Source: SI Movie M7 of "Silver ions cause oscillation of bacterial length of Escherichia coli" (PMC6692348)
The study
The authors use time-lapse microscopy to follow the shape of live Escherichia coli exposed to silver ions (Ag+), compare them with untreated cells, and model the responses.

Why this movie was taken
It is a crop of one bacterium from a larger time-lapse field, made so that its cell length could be measured in each frame. The strain is K-12 Δhns carrying a plasmid for H-NS fused to mEos3.2, but this is phase contrast, so no fluorescent marker is shown; the bacterium is the dark rod on a grey background. Cells were grown to OD600 about 0.3, given 60 µM Ag+ (AgNO3), and placed under a 1% agarose pad of growth medium with 60 µM Ag+, at room temperature, with autofocus. Single panel. Frames were acquired every 8 s and the experiments lasted about 12 h; the file has 1080 frames but only about 360 distinct ones, so real time per movie frame is unsure. No clock is printed. The black bar at top right appears to be a scale bar; its length is not stated.

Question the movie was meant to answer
How does the length of a single bacterium behave over time in the presence of silver ions, if it changes at all?

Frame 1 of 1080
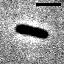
This *Escherichia coli* cell is a pressurised rod. Its cytoplasm holds more solute than the medium, so water enters and turgor stretches the inner membrane against the peptidoglycan wall, which the outer membrane reinforces. Normally the cell lengthens as MreB-guided synthases insert new wall along its sides, then divides at midcell where FtsZ assembles. Length therefore reports two things: slow, irreversible growth, and faster elastic changes as water and solutes move across the envelope.

Silver could disturb both. In other work, Ag+ binds thiols in respiratory enzymes and other proteins, weakens the proton motive force and makes membranes leaky. A cell losing energy should stop growing, while one losing solutes should lose turgor and shrink; a cell that tolerates the dose could keep elongating. The experiment tests which happens.

The bacterium has already met Ag+ before this frame, so this is not an untreated baseline. It still looks like an intact rod, about three to four times longer than wide, with rounded poles and no bulge. Its middle is roughly 6% narrower than the shoulders on either side, a shallow waist that could be an early constriction or just the rod's shape. Its uniformly phase-dark body suggests it still holds dense cytoplasm and has not lysed, although the clipped contrast hides the nucleoid and any early plasmolysis. One frame cannot show whether it is growing.

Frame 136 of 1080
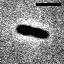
The cell first shrinks and then slowly recovers part of its length, so its envelope probably loses tension early and regains some of it. Pole-to-pole length falls by about 6% over the first 35–40 minutes, then climbs back over the next 50 minutes to end about 2–3% below the start. The companion wide-field movie shows the same cell with a printed clock, which puts successive frames 40 s apart and this frame at about 1.5 h.

The decline and recovery each run through many successive frames, well beyond the roughly 1% scatter of one frame, and the rod slims by about 1% as it shortens. Existing wall would not be removed and replaced this way, so loss and partial regain of water is the better reading. Ag+-induced solute leakage is a plausible cause, but the cell may also be adjusting to the agarose pad.

The cell body stays dense and phase-dark, so bulk lysis has not occurred. The shallow midcell waist persists without deepening. In a companion field of freely growing cells, probably the untreated control, colonies double in roughly 1.5 to 2.5 hours, so the missing net elongation already suggests that growth is held back.

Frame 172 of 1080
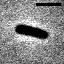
The cell lengthens, passing its starting size for the first time: after a last small dip about 6 minutes into the interval it grows steadily longer for some 18 minutes, ending about 4% longer than at the last note and 1–2% longer than at the start. The rod also becomes about 3% wider as it lengthens, as expected if water enters and stretches the wall in both directions.

New wall could add this much length in 18 minutes at a healthy rate, so this rise alone does not separate growth from stretch. However, it follows an early shrinkage, so at least part of it is probably regained tension rather than new material. What drives the solute balance is not measured; recovery of ion uptake in an Ag+-stressed membrane is a guess.

The body remains phase-dark, so the envelope still retains most of its dense contents. The shallow midcell waist neither deepens nor disappears, so there is no sign that a septum is advancing. At nearly two hours a freely growing cell should be close to doubling, and this one has gained almost nothing, so Ag+ has probably stalled most wall growth.

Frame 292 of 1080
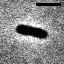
The cell stretches and recoils strongly, which wall growth cannot explain. It relaxes by 2–3% to a low near 2.3 h, lengthens by about 6–7% to a peak near 2.8 h that is about 5% above its starting length, then loses about 9% in only 19 minutes. It ends near 3.2 h about 4% shorter than at the last note. The width follows the length, rising about 5% and falling again, and both poles move outward and then inward together.

Peptidoglycan already inserted would not be withdrawn, so the fall is best read as an elastic wall losing tension as water leaves. A focus change would move the flanks as much as the poles, and a tilt large enough to hide a tenth of the length would blur one pole; neither is seen. In other work, *E. coli* loses volume within seconds of a hyperosmotic shock and recovers over 15–20 minutes (PMC3325977), so a swing over tens of minutes fits slow solute movement better than a sudden shock. Ag+-stressed membranes leaking and then recovering ions is a guess.

The body stays phase-dark, without bulge or ghosting, and the shallow waist does not deepen.

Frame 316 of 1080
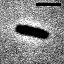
The cell re-stretches quickly, then begins to give the gain back. Its pole-to-pole length climbs by about 9% over some 13 minutes to a peak near 3.4 h, about 5–6% above its starting length, then slips by about 2%. The rod also becomes about 6% wider, so the whole envelope is swelling rather than one pole extending.

Growth at a healthy rate could only just add this much in the time, and it would not follow a recoil of the same size or be undone. Water entering and stretching the wall is the better explanation. In other work, *E. coli* regains volume over 15–20 minutes after a hyperosmotic shock by taking up solutes (PMC3325977), about the speed seen here. Here the cell may be alternately leaking and recovering ions through an Ag+-stressed membrane, but that is a guess.

The rise returns the cell to almost the same peak as the previous swing, which suggests a wall stretched to a similar tension rather than a wall that has grown. The shallow midcell waist remains and the dense body argues against lysis.

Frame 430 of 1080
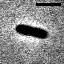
The cell goes through another full swing in length rather than growing. It shortens by about 7–8% in 11 minutes to a low near 3.7 h, lengthens again by nearly 10% over the next 40 minutes to a peak near 4.3 h, then loses 5–6%, ending about 3–4% shorter than at the last note. The low is 4% below the starting length and the peak about 5% above it.

The width narrows and widens in step, by about 6% on the rise, and both poles take part. This repeats the earlier stretching and recoil at a slower pace, and strengthens the case for an elastic envelope whose tension varies. Neighbouring cells in the wide field do not swing together with this one, so a change shared by the whole pad or by the focus is unlikely; the cause lies in or right around this cell.

Probably solutes and water are leaving and returning, perhaps because Ag+ makes ion leakage and recovery alternate. Successive swings take from about half an hour to an hour, so they are repeated but not regular. The pole farther from the broad end looks softer late on, so the last shortening is slightly less certain. The dense body shows neither lysis nor an advancing septum.

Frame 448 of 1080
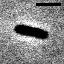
The cell lengthens again, ending about 3–4% longer than at the last note after some 12 minutes. The rise is uneven from frame to frame, but both poles move outward and the rod thickens by about 2%. This continues the alternation of recoil and stretch, and starts from a low that was shallower than the earlier ones.

A healthy cell could add this much by growth in the same time, so this short rise cannot by itself separate new wall from regained tension. The earlier losses of the same size make elastic stretching as water enters the better explanation. Perhaps ions or other solutes are building up again after a leaky phase, but no turgor signal is measured here.

The body is still dense, the shallow midcell waist is unchanged, and there is no evident lysis or division. The length remains within the range it has already covered, so there is no sign yet of lasting growth.

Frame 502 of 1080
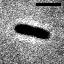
The cell keeps the length it had regained and adds more, ending about 3% longer than at the last note. It reaches its greatest length so far, about 6–7% above the start, near 5.3 h and stays close to that for the rest of the interval. Both poles advance by similar amounts and the rod becomes slightly wider, so the whole envelope is larger rather than one end extending.

The interval lasts 36 minutes, long enough for slow growth to contribute. A small lasting increase in wall area is possible, since this peak is a little higher than the earlier ones and the rod is about 6% thicker than at the start. Added turgor stretch could do the same, and the earlier peaks were all given back. Whether the gain persists will help separate the two.

Even if all of it were new wall, 6–7% in over five and a half hours is far below healthy elongation, so Ag+ is probably restraining growth strongly. The body remains dense, with the same shallow waist and no advancing septum.

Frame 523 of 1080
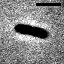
The cell briefly gives back part of the length it had gained and then mostly recovers it, so part of that gain is probably elastic stretch rather than new wall. It shortens to about 5–6% below the frame of the last note, stays short for about three to four minutes, then re-lengthens by about 3% within some 80 seconds. It ends only 1–3% shorter than at the last note, still about 4% above its starting length.

Peptidoglycan already inserted would not normally be withdrawn and restored this way, whereas a wall under changing tension can recoil and re-stretch. Probably the cell briefly loses solutes and water, then partly recovers them; Ag+-induced leakage is a plausible cause, but neither turgor nor ions are measured. Water can cross the *E. coli* envelope within seconds (PMC3325977), so the rebound is not too fast for this. The dip covers only a handful of frames, so it is less secure than the swings lasting half an hour, and a brief change at the soft far pole could exaggerate it.

The body is dense, without gross lysis or division.

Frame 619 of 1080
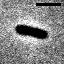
The cell relaxes slowly to a much shorter state and then starts to recover, consistent with lost envelope tension that begins to return. Over about 50 minutes it shortens by 8%, reaching a low near 6.7 h that is about 4% below its starting length. In the last 12 minutes it regains roughly 4%, ending 4–5% shorter than at the last note.

The rod narrows by about 5% as it shortens and thickens again as it recovers. Both poles draw in, one somewhat more than the other, so the whole envelope contracts; withdrawal of cytoplasm at a single pole would not do that. Probably solutes and water have leaked out and partly returned, perhaps because Ag+-stressed membranes retain ions poorly.

The fall removes all of the length gained since the start, so the earlier maximum was mostly stretch, and any new wall added over nearly seven hours amounts to very little. The rod at this low is about as wide as at the beginning. The dense body still argues against gross lysis, and the shallow midcell waist has not deepened.

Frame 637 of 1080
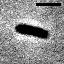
The cell continues to recover slowly from its shortened state, though the gain in this interval is only about 1%, within the uncertainty of single frames. Taken with the rise just before, it has re-lengthened by nearly 5% from the low and is back at about its starting length, with its width recovering too. Envelope tension is probably returning, without the quick re-stretching seen in earlier swings.

The pole farther from the broad end looks squared-off in the last view. That shape is absent in the frames just before it, so it is probably edge contrast and not cytoplasm pulling back from the wall.

Twelve minutes have passed. A freely growing cell would gain several percent in that time, so this interval alone is a weak test of growth; the fact that the cell is no longer than it was seven hours earlier is the stronger evidence that Ag+ is holding wall insertion down. The body remains dense, with no advancing septum.

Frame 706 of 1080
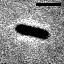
The cell re-stretches and then starts to relax again. Over the first half-hour it lengthens by about 5%, reaching a peak near 7.6 h that is 5–6% above its starting length, then slips by about 2%, ending 3% longer than at the last note. The rod widens by about 3% as it lengthens and both poles move outward, so this is another swelling of the whole envelope.

The rise completes the recovery from the deep low and brings the cell almost back to its earlier maximum. A wall that returns to nearly the same largest size after each recoil is probably being stretched to a similar tension, as the cell takes back solutes and water, with little material added. Growth at a healthy rate would have added more than this in 46 minutes and would not have slipped back.

The far pole, squared-off in one earlier view, is rounded again, which supports reading that shape as edge contrast. The dense body shows no gross lysis, and the shallow waist is unchanged.

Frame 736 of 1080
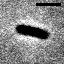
The cell relaxes gently, losing about 1–2% of its length over 20 minutes. The loss is small, but it continues the decline from the last peak and the rod narrows by about 1% with it, so it is more likely a slow fall in envelope tension than scatter. It is still about 2% above its starting length.

The change is much slower than the recoils earlier in the movie, which took 10–20 minutes to remove 7–9%. Solute loss is probably only slightly ahead of uptake at this stage, though neither is measured.

A freely growing cell should lengthen measurably in 20 minutes, and this one shortens, so Ag+ is probably still suppressing wall insertion. The dense body shows no gross lysis or division, though slow ion leakage would not show as a loss of contrast here.

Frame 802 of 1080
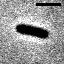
The cell recoils and re-stretches again. It shortens to a low near 8.6 h, about 3–4% below the last note and 1% below its starting length, then regains most of this by the end of the interval. Both poles draw in and move out by similar amounts, which fits a whole envelope losing and regaining tension; the width changes by only about 1%.

The swing is about half the size of those in the first seven hours. Probably water and solutes leave and partly return, perhaps through Ag+-stressed membranes. The dip in the last view coincides with a brief brightening of the whole field that trims the dark outline of neighbouring cells too, so it is not a change in the cell.

The recoil takes about half an hour and the recovery about 15 minutes. Nearly nine hours in, the cell is within a few percent of its first length, whereas freely growing cells would have divided several times, so Ag+ is probably restraining wall insertion. The dense body shows no gross lysis or advancing septum.

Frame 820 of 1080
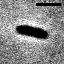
The cell relaxes once more, shortening by about 3% over the last few minutes of the interval and ending about 1% below its starting length. It holds its regained length for the first half, then both poles draw in and the rod slims by about 1%. The direction and the small change in girth fit a slight loss of envelope tension.

This is a small swing, only a few times the scatter of one frame, but it runs through several successive frames and returns the cell to the same low it reached half an hour earlier. Repeated return to nearly the same length suggests an elastic wall varying around a size it has not outgrown. Leakage and recovery of solutes remain a plausible cause, not a measured one.

Twelve minutes is short for testing growth, but the absent gain over more than nine hours fits Ag+ restraining wall insertion. The dense body shows no gross lysis, and the waist has not deepened.

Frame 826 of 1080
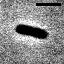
The cell does not visibly change: its length stays at the bottom of the last swing, about 1% below the starting length, and its width holds. Differences between single views here are no larger than the scatter of one frame.

The interval is only four minutes, too short to show growth and shorter than any of the larger swings. It tells us that envelope tension is steady for the moment at the low end of its range.

One pole goes from tapered to blunt between views. In other work, *E. coli* polar peptidoglycan is largely inert, so rapid wall remodelling there is unlikely, and this is probably edge contrast. The cell remains dense, without gross lysis or an advancing septum.

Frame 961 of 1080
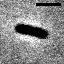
The cell lengthens and then fluctuates at the longer size. It gains about 4% within the first 15 minutes, then slips and recovers by 2–3% three times over the next hour, with a highest point near 10.4 h about 4–5% above the starting length. It ends about 4% longer than at the last note.

These swings are about a third the size of the largest ones before, and some last only about 20 minutes. Each runs through several successive frames with both poles taking part, so they are more than edge scatter, although the width changes by only 1–2%. The envelope is probably still losing and regaining tension, but over a narrower range and around a longer average than at the last note. Less leakage, better recovery of ions, or a stiffer wall could each narrow the range; none is measured here.

Ninety minutes is long enough for a healthy cell to elongate by half or more, and this one has gained only what it had held before, so Ag+ is probably still suppressing wall insertion. The far pole looks more diffuse than earlier. The dense body shows no bulging, gross lysis or advancing septum.

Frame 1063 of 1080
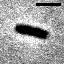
The cell lengthens slowly for about 45 minutes, by nearly 4%, to a peak near 11.6 h that is about 6% above its starting length, after a slight dip at first. Width increases by about 2%. The gradual rise could reflect water entering and stretching the wall, or a little new wall, and it does not exceed the longest state reached near 5.3 h.

The loss in the last views is not a recoil of this cell. The whole field brightens by nearly a fifth for a moment, and neighbouring cells lose length and width in the same frames, so the dark outline is trimmed by illumination. Leaving those frames out, the cell ends only slightly below its peak, about 2% longer than at the last note.

At nearly 12 hours the cell is about 4–5% longer and 5–6% thicker than at the start, whereas freely growing cells would have divided several times, so Ag+ is probably restraining wall insertion. The dense body shows no gross lysis, and the shallow waist has not deepened, but this does not prove the cell is alive.

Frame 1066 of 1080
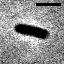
The cell regains its apparent length and girth within the next two minutes, as the field returns to its usual brightness. The neighbours recover at the same time, so this is recovered edge contrast and says nothing about turgor. The cell itself is probably unchanged, still about 4% longer than at the start.

The far pole carries a small dark point beside a grey fringe. A leaking or blebbing envelope could protrude there, but this pole has been rather diffuse for the past hour or more and its outline varies from frame to frame, so I would not call it a bleb. A thin or withdrawing cytoplasm at that tip is possible, and so is a pole lying slightly out of focus.

Two minutes is too short for wall insertion to show. The dense body still shows no gross lysis or division.

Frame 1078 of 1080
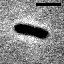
The cell holds its length as the movie closes, about 4% above its starting length, so its envelope neither recoils nor stretches clearly in these last eight minutes. The small displacements move both poles the same way, as the whole rod shifts. The far pole loses its small dark point and varies between ragged and smooth, which argues against a bleb there, although its edge stays more diffuse than early in the movie.

Eight minutes is too short to reveal growth. Across the 12 hours, the cell has swung repeatedly by up to about 9–10%, with swings lasting from about half an hour to two hours, around a length that rose only a few percent. Ag+ is therefore probably restraining wall insertion, while leakage and recovery of solutes could explain the swings; turgor was not measured, so both remain inferences. The larger swings fade after about seven hours.

The dense body shows no gross lysis, and the shallow midcell waist present at the start never deepened. A cell that can re-stretch its wall several times probably kept a working membrane at least through those swings, but the quiet ending cannot show whether it is still alive.

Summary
*E. coli* lengthens irreversibly by inserting wall under turgor, and reversibly as water and solutes stretch or relax the envelope. This Ag+-exposed cell shows little of the first and much of what looks like the second. The companion wide-field movie shows the same cell with a printed clock: frames are 40 s apart and the movie spans 12 h. The cell shortens by about 6% in the first 35–40 min, then alternately stretches and recoils, with peaks near 2.0, 2.8, 3.4, 4.3, 5.3 and 7.6 h and lows near 1.6, 2.3, 3.1, 3.7, 4.7 and 6.7 h. The largest swings are 9–10%; after about 8 h they are mostly 2–4%. At the end it is about 4% longer and 5–6% thicker than at the start. Ag+ is probably restraining wall insertion, and solute leakage and recovery might explain the swings. The body stays dense, without lysis; a shallow midcell waist is present throughout but never deepens.

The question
The length of this cell fluctuates repeatedly and reversibly, as irregular oscillations around a nearly constant value, instead of rising steadily or collapsing. It ranges from about 6% below to 6–7% above the starting length. Swings last from about half an hour to two hours, with no fixed period. They are far larger than the roughly 1% scatter of one frame and appear again when the same cell is measured in the wide-field movie. Other cells in that field change length independently, so shared drift, focus or a change across the pad cannot explain them. A few sudden one- or two-frame shortenings, such as near frames 801 and 1063, are brightness flashes shared by all cells. In a companion field of freely growing cells, probably the untreated control, colonies double in about 1.5–2.5 h. That supports arrest under Ag+, but such fast-growing cells cannot show whether swings like these occur without it.

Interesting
1. Width rises and falls with length, by about 5–6% when length changes 9–10%, and both poles move. The envelope is probably being stretched as a whole. In other work, *E. coli* recovers volume over 15–20 min after a hyperosmotic shock, about as fast as the quicker swings here, but the initial shrinkage there was mainly in radius (PMC3325977), so simple water loss may not be the full explanation. Confidence is moderate that the swings are real, low for their cause. Ion and membrane-potential reporters, fixed cells and controlled osmotic shifts would test it.

2. Large swings fade after about seven hours, while the pole opposite the broad end becomes more diffuse late on. The cell could be losing the ability to rebuild its ion gradients, adapting to Ag+, or withdrawing cytoplasm from that tip; soft focus is also possible. Confidence is low. A viability dye, inner-membrane and periplasmic labels and focal stacks would separate these.

3. The shallow waist, 6–8% narrower than the shoulders, stays unchanged for 12 h. Division may have been arrested early, or this may just be the cell's shape. Another Ag+-treated cell from the same field shrinks by about a fifth and loses its bright halo from about 3.5 h, so cells at one dose respond very differently. FtsZ and fluorescent D-amino acid labels, with Ag+ washout, would show whether growth and division can resume.

